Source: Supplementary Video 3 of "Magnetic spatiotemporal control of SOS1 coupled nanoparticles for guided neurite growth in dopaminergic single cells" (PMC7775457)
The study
The authors make fusion proteins of RAS-pathway signalling molecules with a HaloTag, express them in neuron-like cell lines, and test whether magnetic nanoparticles carrying the HaloTag ligand can bind these proteins inside the cell and be manipulated with a magnet.

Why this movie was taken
It belongs to the control experiment. Living SH-SY5Y human neuroblastoma cells were transfected with HT-SOS1cat-Clover (a green fusion protein, not shown here) and microinjected in the cytoplasm with nanoparticles lacking the HaloTag ligand. Red is the rhodamine fluorescence of the nanoparticles. A small magnetic tip on a micromanipulator is used near the cells during the recording; its position and timing are not given for this file. Single panel, fluorescence microscope, 60x water objective. The printed clock runs from 1 s to 8 min 31 s, roughly 10 s per distinct frame (inferred from the frame count). Scale bar 20 µm.

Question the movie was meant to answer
Does the distribution of nanoparticles without the ligand inside the cells change during the magnetic manipulation, and if so where and when?

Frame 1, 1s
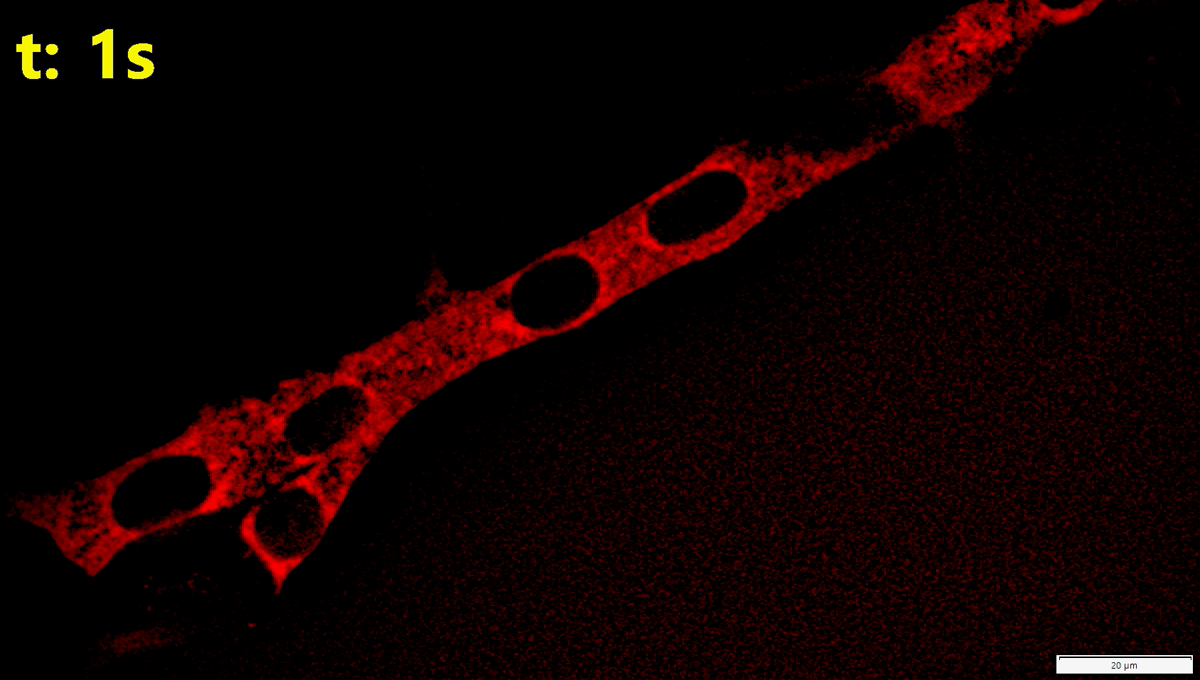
These SH-SY5Y neuroblastoma cells lie end to end in a chain, their cytoplasm loaded with rhodamine-labelled magnetic nanoparticles. The culture was also transfected with HT-SOS1cat-Clover, a HaloTag fusion named for the catalytic part of SOS1, the exchange factor that loads RAS with GTP at the plasma membrane. The paired Clover recording shows the fusion in the upper cells and the lower forked cell, but almost none in the left forked cell. HaloTag bonds covalently to its chloroalkane ligand, but these particles lack it, so they should not attach to the fusion protein by that route. The control therefore asks how bare particles respond to a magnet: a pull strong enough to beat diffusion and drag in the crowded cytosol should pile them up on the side nearest the tip, and mobile particles should spread out again once it is withdrawn.

At the start, particles fill the cell bodies and reach into the tapering ends, with no one-sided cap that would suggest attraction. Most nuclei are dark, sharply outlined ovals, consistent with particles too large to pass nuclear pores passively. The faint signal over two nuclei at the forked end is probably out-of-focus cytoplasm. A fine dark mesh suggests organelles and vesicles exclude the particles, while brighter patches beside some nuclei may be thicker cytoplasm or local clustering. A single frame cannot show whether the particles are mobile or whether the tip is already near.

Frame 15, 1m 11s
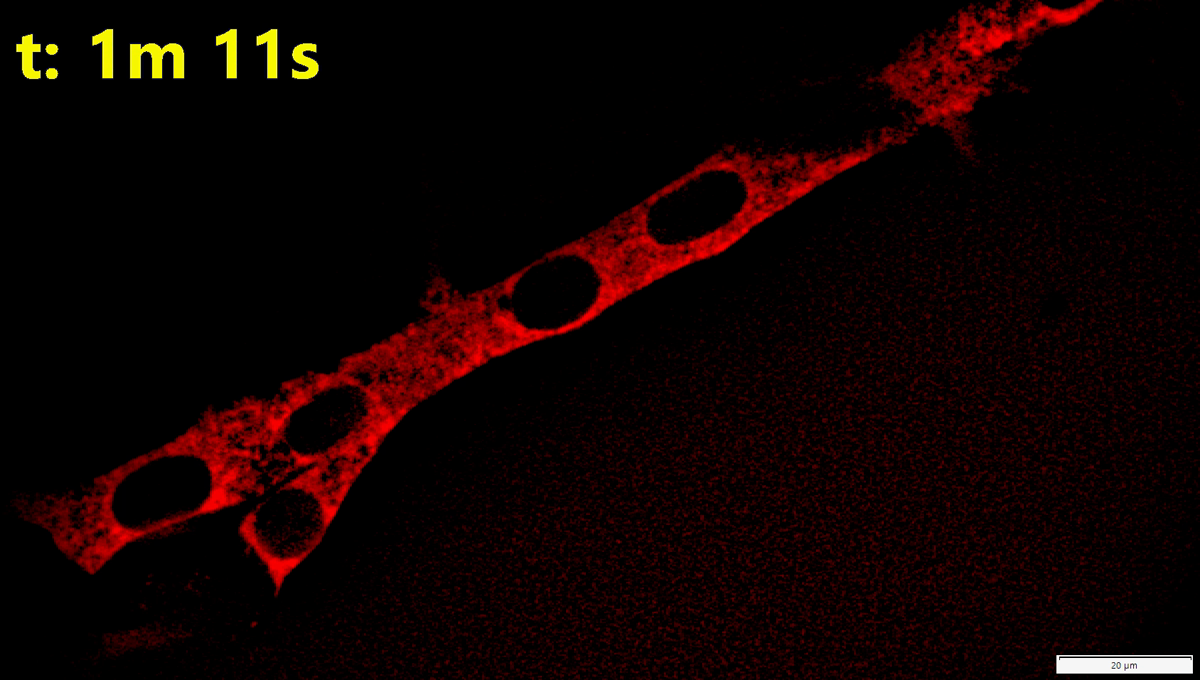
The particles begin to shift toward one side of the cells well within this minute. Through 31 s they stay evenly spread. Between 31 s and 41 s the lower flank beside the uppermost nucleus brightens by about 10% while the opposite flank dims by about as much, and the difference widens at 1 min 11 s. One flank gains what the other loses, as expected if particles drift across the cytosol under a magnetic force. Clover in the same cells, recorded in parallel, shows no such shift, which argues against a change in cell shape or focus. The far upper cell meanwhile shows a small particle-filled spike on its lower flank, clear by 1 min 11 s, probably particles entering a thin process or retraction fibre; a newly extending protrusion could look the same.

The lower forked cell starts to follow: its outer edge brightens while cytoplasm beside the cleft thins slightly. The fine dark mesh keeps rearranging, which suggests organelles and vesicles moving through the particle-filled cytosol, although detector noise adds to the flicker.

At 1 min 11 s the faint background in the medium darkens abruptly far out on this same side, probably the shadow of the magnetic tip. The earlier shift would then reflect a field that reaches the cells before the tip enters view.

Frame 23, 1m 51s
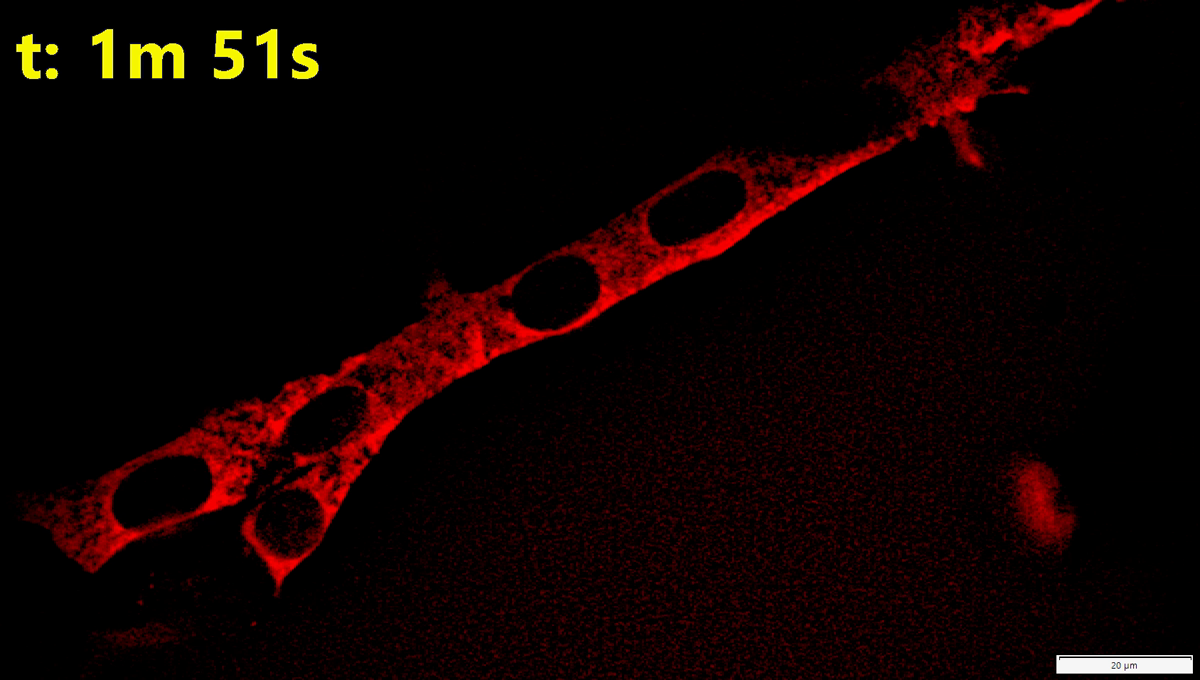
The particles keep shifting toward one side of the cells, as a magnetic pull would do. Between 1 min 21 s and 1 min 51 s, the upper cells brighten along their lower flank while the cytoplasm opposite becomes thinner and more mesh-like. The process joining them to the far upper cell narrows to a bright strand along the same edge, and that cell's spike fills strongly, with a second thin projection beside it. Nuclei and outlines stay put, so particles are probably moving through the cytosol rather than the cells moving.

At 1 min 51 s a blurred bright body appears outside the cells on this side, probably the magnetic tip, perhaps coated with particles. The bias begins before it is visible, as expected if the field reaches the cells during approach. The lower forked cell shifts the same way but less: its outer edge brightens, cytoplasm beside the cleft thins, and particles bank up against the border where it meets the upper cells. A weaker shift there fits a force that falls with distance. Without HaloTag ligand, at least some particles are mobile; Clover in the same cells does not follow them, so focus or shape change is an unlikely cause.

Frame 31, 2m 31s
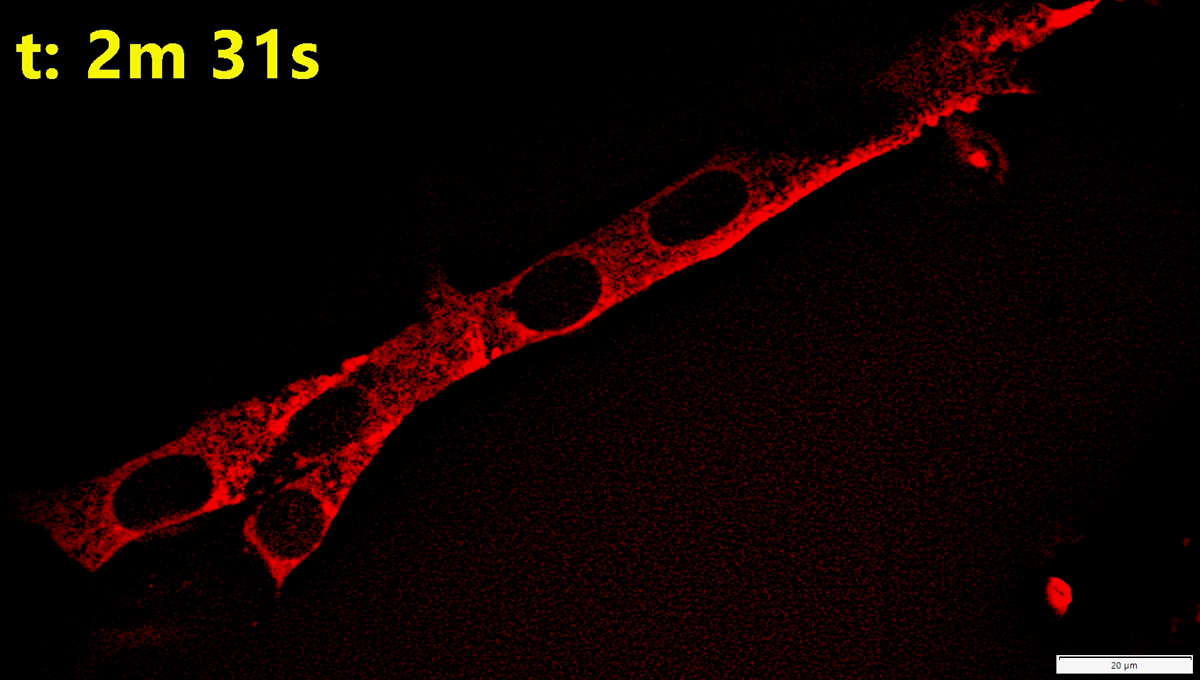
The nanoparticles stay biased toward the tip's side in the upper cells, with little further build-up. The flank beside the uppermost nucleus and the edge of the process beyond it remain bright, while the far upper cell's body stays thin and mesh-like. The pull may now be roughly balanced by diffusion and crowding against the membrane. The lower forked cell holds a similar but weaker bias, with particles packed along its outer edge and in a sharp band at the border facing the upper cells. The left forked cell, which lacks the fusion protein, responds too: its outermost end fades while its process alongside the neighbour holds its brightness.

At 2 min 11 s the probable tip abruptly sharpens, with fluorescent material on it. The nuclei become hazier and the cytoplasm finer-grained at the same moment, but so does the noise in empty medium, while the Clover recording does not change. That points to a change in how the rhodamine image was made, so the faint nuclear signal is probably not particle entry. The far upper cell's spike has become a rounded, bleb-like compartment with a bright core, probably concentrated particles inside swollen membrane.

By 2 min 31 s the tip has moved roughly 15 µm farther from the chain, yet the particles have not visibly spread back.

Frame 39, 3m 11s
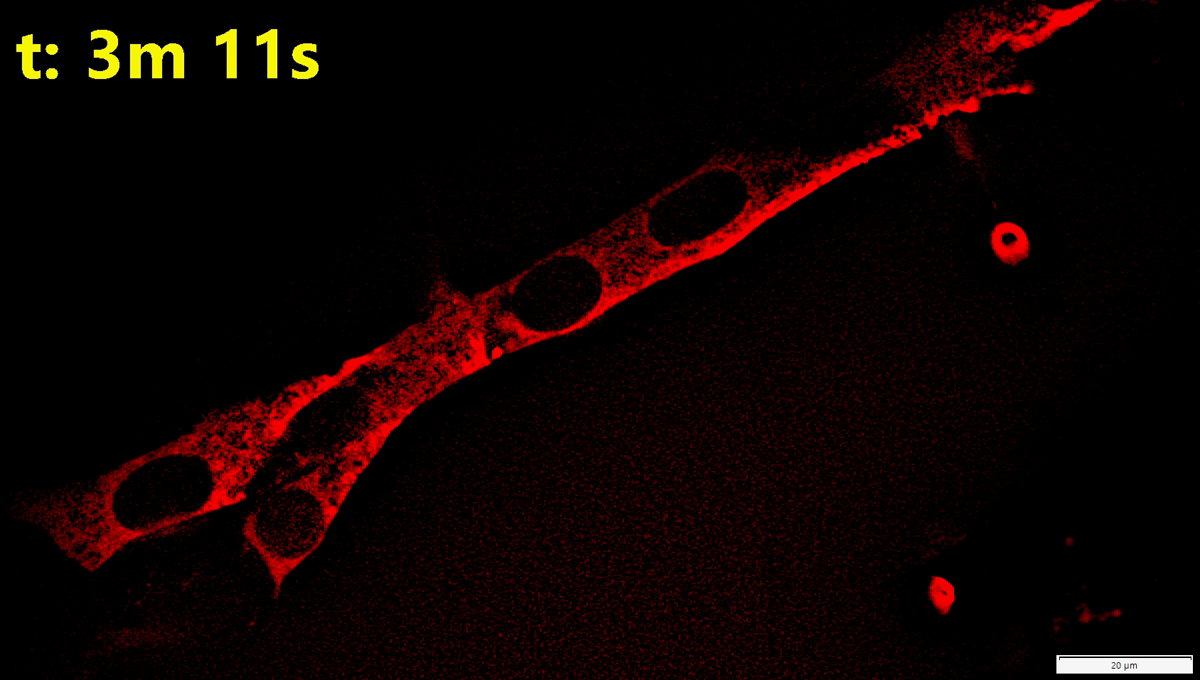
The far upper cell's particle-loaded bleb yields abruptly to the pull. Its bright core creeps outward by only 1 to 2 µm through 3 min 1 s. In the next 10 s it disappears from beside the spike, and a bright ring about 6 µm wide appears about 11 µm farther out. In the paired Clover image, stamped one second earlier, a small spot lies on the line between spike and ring, about 5 µm short of the ring. The body was therefore probably caught in flight at several micrometres per second, which makes a vesicle merely drifting into focus unlikely. A faint streak from the spike points toward it, so the bleb was drawn out on a membrane tether or has pinched off. Sudden loss of the membrane's grip on the cortical actin would explain slow creep followed by a jump.

The probable tip shifts about 17 µm along the chain between 2 min 51 s and 3 min 1 s, which may have changed the force. Inside the upper cells, the tip-side edge and connecting process stay loaded. The lower forked cell keeps moving toward a stronger bias, its cleft side now thinned to roughly half of its starting signal while its outer edge and end border stay bright. Particles seem mobile enough to gather at the membrane, where collective pulling could deform it.

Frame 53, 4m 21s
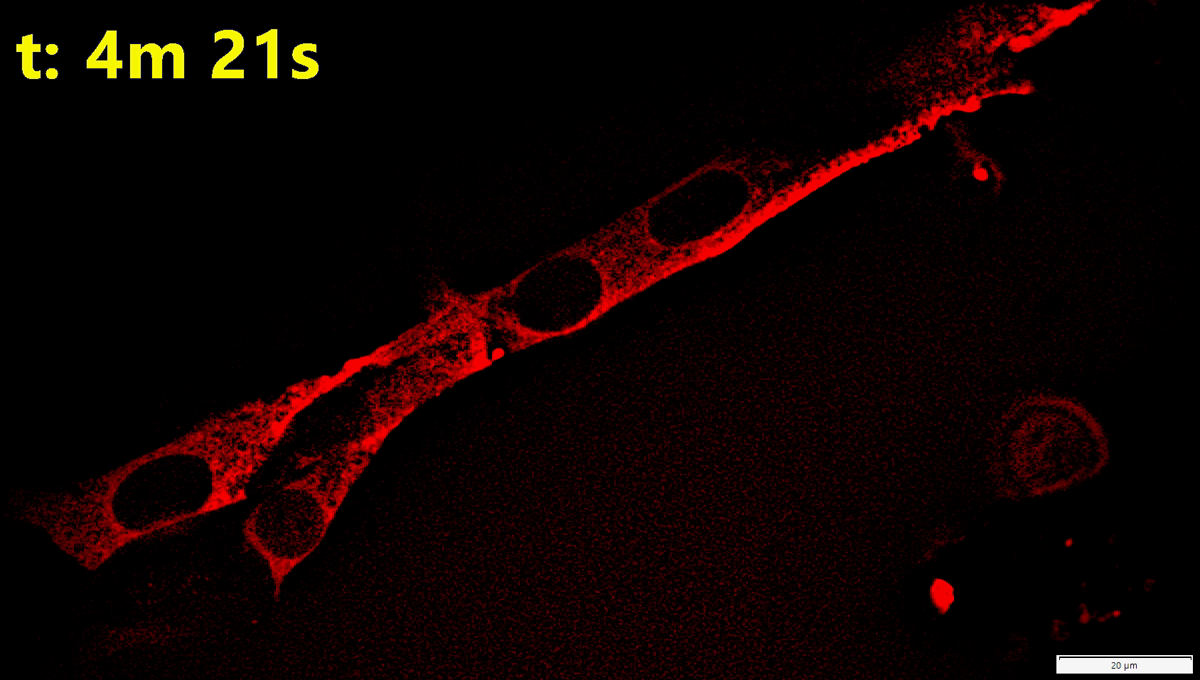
The far upper cell has probably lost its particle-loaded bleb to the magnet. Within 10 s of the last note, the ring vanishes and a hazy, larger round body appears about 27 µm farther along the same line from the spike, beside the probable tip. The tip's bright clump did not move in those 10 s and no such body was there before, so it is unlikely to be part of the tip coming into view. It then stays put. The bleb likely pinched off, crossed the low-drag medium and stuck to the tip, where it looks about 14 µm wide probably because it lies out of focus. The two bodies cannot be followed continuously, but timing and path favour detachment over a lasting tether.

The cell is already loading a replacement. A small bright core at the spike's end grows from 3 min 21 s, and a faint curved outline forms around it by 4 min 11 s, suggesting a new bleb. Particles evidently still reach the spike, probably from the cell body.

Inside the chain, the tip-side edge stays bright while cytoplasm opposite the uppermost nucleus thins further. The lower forked cell thins along the cleft while its outer edge and the band at its end border stay loaded, a bias in the same direction. The left forked cell continues to drain from its outermost end as its process brightens.

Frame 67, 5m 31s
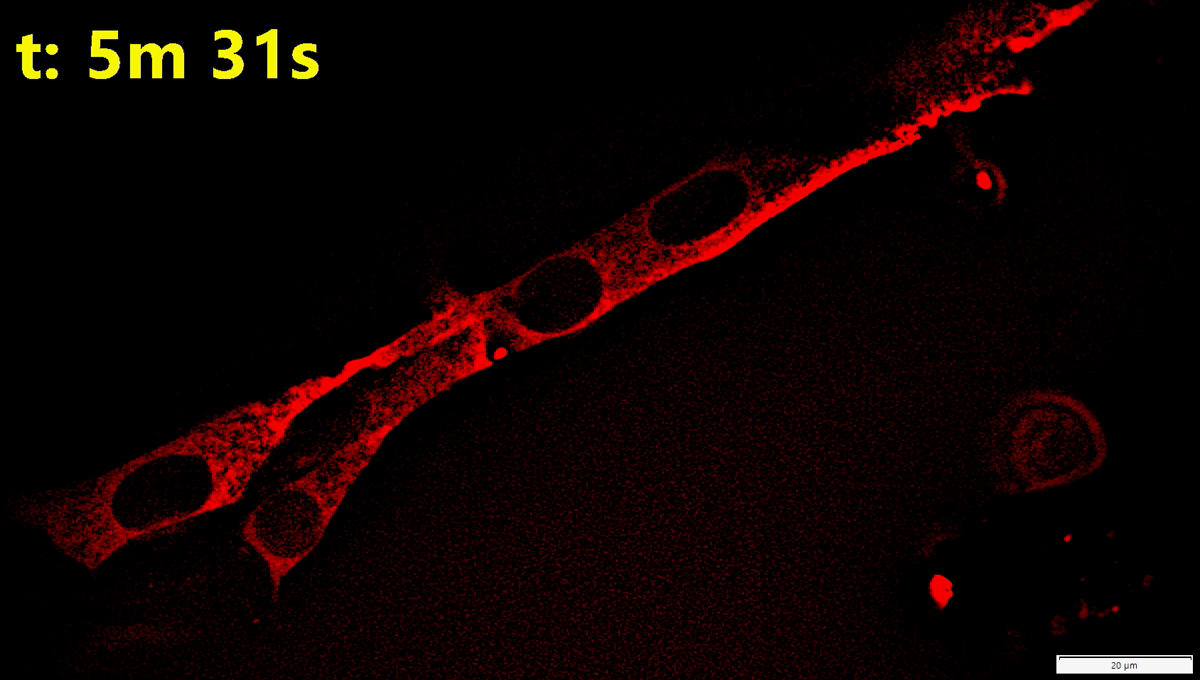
The upper cells appear to have settled near a steady state under a sustained pull. Their particles stay packed along the tip-side edge and connecting process, with no visible spreading back, while the probable tip and the captured round body hardly move. At the far upper cell's spike, the replacement bleb's core gets larger and creeps 1 to 2 µm outward. Particles are probably still feeding in or compacting there. The first bleb crept similarly before it jumped, but this one is still held, perhaps by membrane tension and cortical attachment.

The left forked cell is moving its particles along its own length. Its outermost end has lost over a third of its starting signal, while its process alongside the neighbour has become a bright strand. That is the end nearer the tip, so this cell responds although it carries almost no fusion protein. The process is now beginning to show small dark, rounded holes, probably vesicles or vacuoles that exclude particles. In the lower forked cell, cytoplasm beside the cleft keeps thinning, and the dark gap between the two cells' bright parts becomes more obvious.

Near the junction, a bright bead persists in a darker pocket, perhaps a particle cluster in a vesicle or small protrusion, but it does not travel toward the tip.

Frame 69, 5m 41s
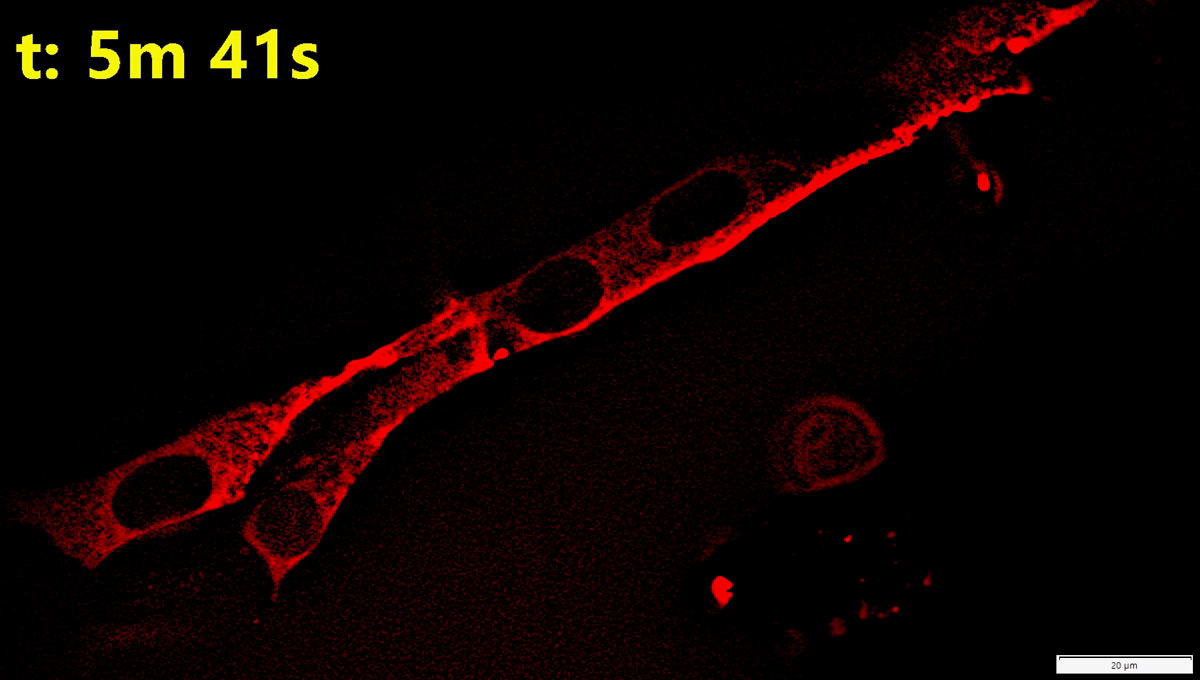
The nanoparticles begin to follow a change in the pull's direction within 10 s. The fluorescent clumps on the probable tip and the large round body shift together by about 32 µm along the chain, toward the forked cells, ending nearer the cells' flank. Moving in step, with no change in spacing, means the round body is now attached to the tip, as expected for a bleb captured by the magnet.

Beside the uppermost nucleus, signal at the outermost tip-side rim rises by about 40% in this single step while the opposite flank thins further, so the stronger pull is already packing particles against the membrane. The lower forked cell's outer edge brightens by about a tenth, and in the left forked cell particles move slightly back from the process toward the body, as a pull from a less oblique direction might do. These changes are small, but they appear together. Particles near the membrane need to travel only a micrometre or so, which diffusion and drift can manage in seconds.

The replacement bleb's core is still held at the spike, joined to the cell by a faint neck.

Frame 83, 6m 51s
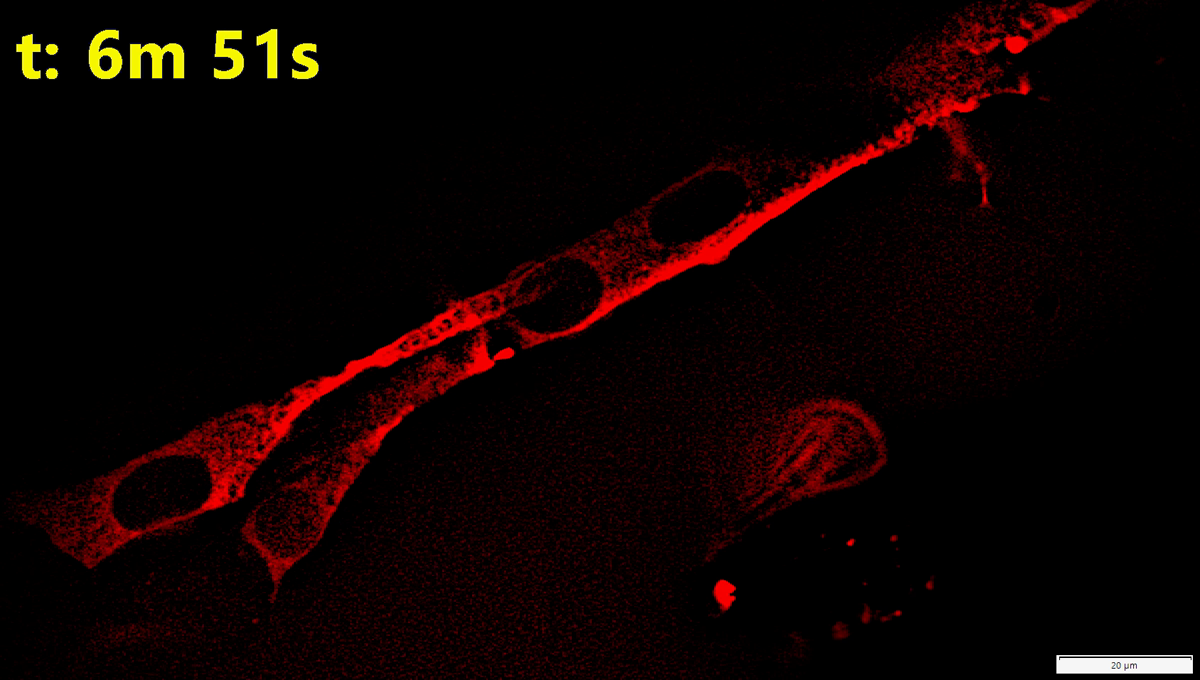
The left forked cell's particle-filled process now advances over its neighbour's nucleus. From about 6 min 1 s a faint tongue creeps past the junction, and by 6 min 51 s it reaches several micrometres onto the nearest upper nucleus. Behind it, the process has become a chain of round dark compartments in bright cytosol. The process may be extending, or particles may be filling a thin part already there; with no Clover in this cell, its outline cannot be checked.

The far upper cell loses its replacement bleb, supporting a membrane that yields abruptly under sustained load. The bright core is still held at 5 min 51 s, shrinks by 6 min 1 s as a thin thread extends about 3 to 4 µm toward the tip's side, and is gone by 6 min 11 s. Rhodamine haze appears in the nearby medium in that same step, without any in the Clover recording, so the bleb probably ruptured and released particles. The thread persists, probably a membrane tether.

A rounded bulge swells on the tip-side edge beside the uppermost nucleus, peaks around 6 min 21–41 s, then partly subsides, probably where packed particles push on the cortex. The lower forked cell holds its tip-side bias, and its junction bead elongates. Streaks brighten on the large round body from 6 min 41 s, perhaps released particles collecting on it.

